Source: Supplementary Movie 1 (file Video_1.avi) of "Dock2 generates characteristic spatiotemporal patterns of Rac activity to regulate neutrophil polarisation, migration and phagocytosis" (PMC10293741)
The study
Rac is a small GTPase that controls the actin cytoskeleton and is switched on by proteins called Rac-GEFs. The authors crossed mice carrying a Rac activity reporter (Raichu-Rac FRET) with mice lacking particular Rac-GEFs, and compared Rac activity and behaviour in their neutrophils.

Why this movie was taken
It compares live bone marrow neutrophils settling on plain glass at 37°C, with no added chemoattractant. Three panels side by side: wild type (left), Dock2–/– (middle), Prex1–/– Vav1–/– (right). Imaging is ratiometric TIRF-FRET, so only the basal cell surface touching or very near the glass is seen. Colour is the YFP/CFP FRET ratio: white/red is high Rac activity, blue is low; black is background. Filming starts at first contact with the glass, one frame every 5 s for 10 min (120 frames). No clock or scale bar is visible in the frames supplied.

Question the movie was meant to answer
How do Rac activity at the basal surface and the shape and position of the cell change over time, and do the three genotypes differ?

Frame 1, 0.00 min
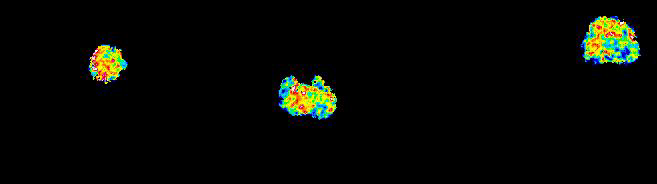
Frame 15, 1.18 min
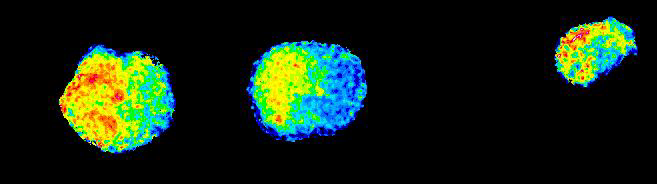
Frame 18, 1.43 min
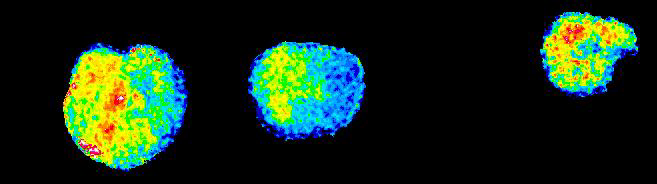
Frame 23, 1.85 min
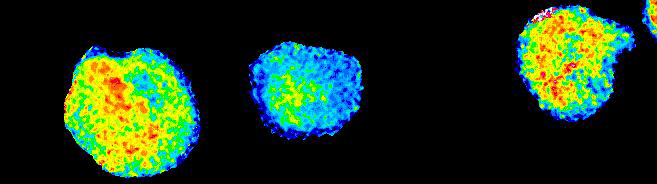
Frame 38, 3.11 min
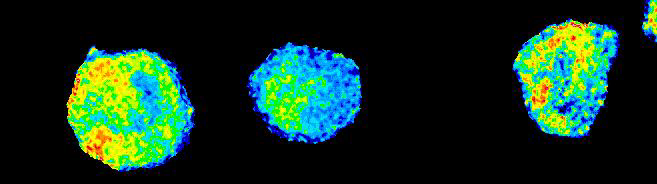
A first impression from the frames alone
Rac activity keeps returning to the site of first contact, which later lies at the base of the leading lobe. The small first footprint (0.00 min) overlies a patch of glass that ends up near one margin, because the cell spreads mostly away from it. From about 2.3 min a high-Rac zone sits on or close to that patch. It shifts aside around 6-6.5 min, returns by about 7.1 min, and sharpens into the stationary focus at 8.07-9.41 min. The final leading lobe grows out beside it. The notes recorded a fixed focus but did not link it to the first contact. The oldest adhesion may keep a store of Rac-GEFs or PIP3 that biases where the front forms without chemoattractant. Acceptor bleaching should lower the ratio most in the longest-lit membrane, so it does not readily explain this. A fixed illumination or registration bias could, since all three cells tend to be more active on the same side. One cell cannot exclude coincidence.

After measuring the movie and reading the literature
Rac hotspot overlaps cell's first landing spot
In the one normal mouse neutrophil shown (1 of 1), the brightest interior Rac zone often lay over the inner half of the patch of glass the cell touched first, and the new front grew next to that patch, but the patch as a whole was no brighter than chance and one of two mutant cells lacked the overlap.

The decisive test cannot be run: the files hold one wild-type neutrophil filmed from first contact. The first reader proposed that its landing site stays favoured for Rac activity and that the leading lobe later grows beside it. The direct version, that the whole first footprint is later more active than random patches, came out against it (p=0.24 raw, 0.16 detrended).

What is seen is narrower. In 1 of 1 wild-type cell, the brightest interior point lies within the footprint in 81-87% of frames after 2.3 min, against about 9% for moved outlines, nearly always in its inner half. In the rim-excluded contact-age analysis, this oldest ground is also the brightest bin. From 8 min a compact focus stays almost still on the glass while the left edge moves 28 px outward.

Much speaks against memory. The hot zone is centred about 16 px inward, and ground gained one frame later fits better. The footprint was not the peak during early spreading, cooled to the 8th percentile near 5 min, and the tracked peak wandered away at 6.3-6.8 min. With position and edge trends removed, most of the effect comes from the last two minutes. Only seven to nine independent patches fit in the cell.

The lobe does start beside the site: its base touches the footprint edge. But it is centred 16-20 px away, toward the stretch of rim that was hottest in 43 of 58 preceding frames, while the rim outside the footprint was cool. This fits the authors' statement that protrusions form where peripheral Rac activity is highest.

Of the two mutant cells, Dock2-/- overlaps weakly and only late, and Prex1-/-Vav1-/- not at all. The other two movies begin after spreading. A left-high gradient is shared; opposite rim asymmetries argue against one common registration shift, but illumination bias is not excluded.

I judge coincidence most likely (about 65%): the site lies just inside a persistent margin on the favoured side, where slowly changing Rac patches overlap it. Mechanism is untested; no GEF, PIP3 or integrin was imaged. Published feedback in HL-60 cells has the opposite sign. Figure 3, the only figure of this experiment, and the passages read do not register Rac to the landing site. The authors' repeat cells, aligned on frame 1, could settle it.

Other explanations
1. Local memory of first adhesion (retained Rac-GEF or PIP3), about 12%. For: the "against" list above. Against: intermittent, at chance early, displaced inward, absent in the Prex1/Vav1 cell. No molecular marker imaged.

2. Illumination or channel-registration bias as the main cause, about 15%; possibly a contributor. For: all three cells are higher on the left at nearly all sampled times (exception: Dock2-/- frame 1, +0.0020); CFP and YFP come from separate cameras aligned afterwards. Against: rim asymmetry is opposite in wild type and Dock2-/-, so one common shift fails, though each recording may have its own; a fixed field cannot make the patch cool near 5 min and reheat. Not settled: raw channels and camera position are not supplied.

3. A stationary basal structure or thick cell body at the lobe base, about 8%. For: late focus fixed and interior. Against: ratioing should partly cancel thickness. Untested, no intensity channel.

4. Bleaching. Overall scale value falls 0.65 to 0.35 in wild type; it should lower a long-lit patch, so it does not explain the overlap (inference).

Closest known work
Nearest opened: PMC10293741 (source). Same cell; reports the front at the highest peripheral Rac activity. Left as new: only a possible overlap, in 1 wild-type cell, between an interior hotspot and the first footprint.

PMC11927589 (opened by passages): mouse neutrophil spreading; Fig S3A plots centroid relative to the initial landing spot. Same reference point; no Rac claim in the passages seen.

PMC10553818 (opened by passages): HL-60 local negative feedback on Rac; previously stimulated edges respond less. Local history, opposite sign, no landing sites.

PMC10703174 (opened by passages): Tiam1 in neutrophil adhesion and polarity; nothing on landing-site Rac in the passages seen.

PMC8479871 (not opened, abstract opening only): curvature pins PIP3 waves; a possible mechanism for a fixed focus.

The 2014 Rac-FRET mouse paper (source reference 41) could not be opened (id tried from memory), so prior report there is not excluded. Searches match titles and abstracts only.

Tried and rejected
- Whole-footprint ratio against same-shaped patches, raw and detrended: chance to borderline.
- Contact age against late ratio in wild type: raw rank correlations -0.28, -0.30, -0.13 (older is higher, favouring the claim), but after x, y and edge removal 0.30, 0.05, -0.33, inconsistent. Prex1/Vav1 raw is reversed (0.18 to 0.40).
- The frame 1 bin, away from rims, is the brightest age bin in wild type in all three windows (0.68, 0.68, 0.61), which favours the claim but excludes the cool outer part.
- Glass frame against centroid frame: no difference before frame 84; later centroid equal or slightly better (0.32 v 0.20 at 12 frames), so no general glass-fixed pattern.
- One common registration shift: rejected.
- My first draft said the lobe grew from a separate stretch of edge. A check corrects this: its base is centred away but reaches the footprint edge.
- Repeated frames: every consecutive pair differs.

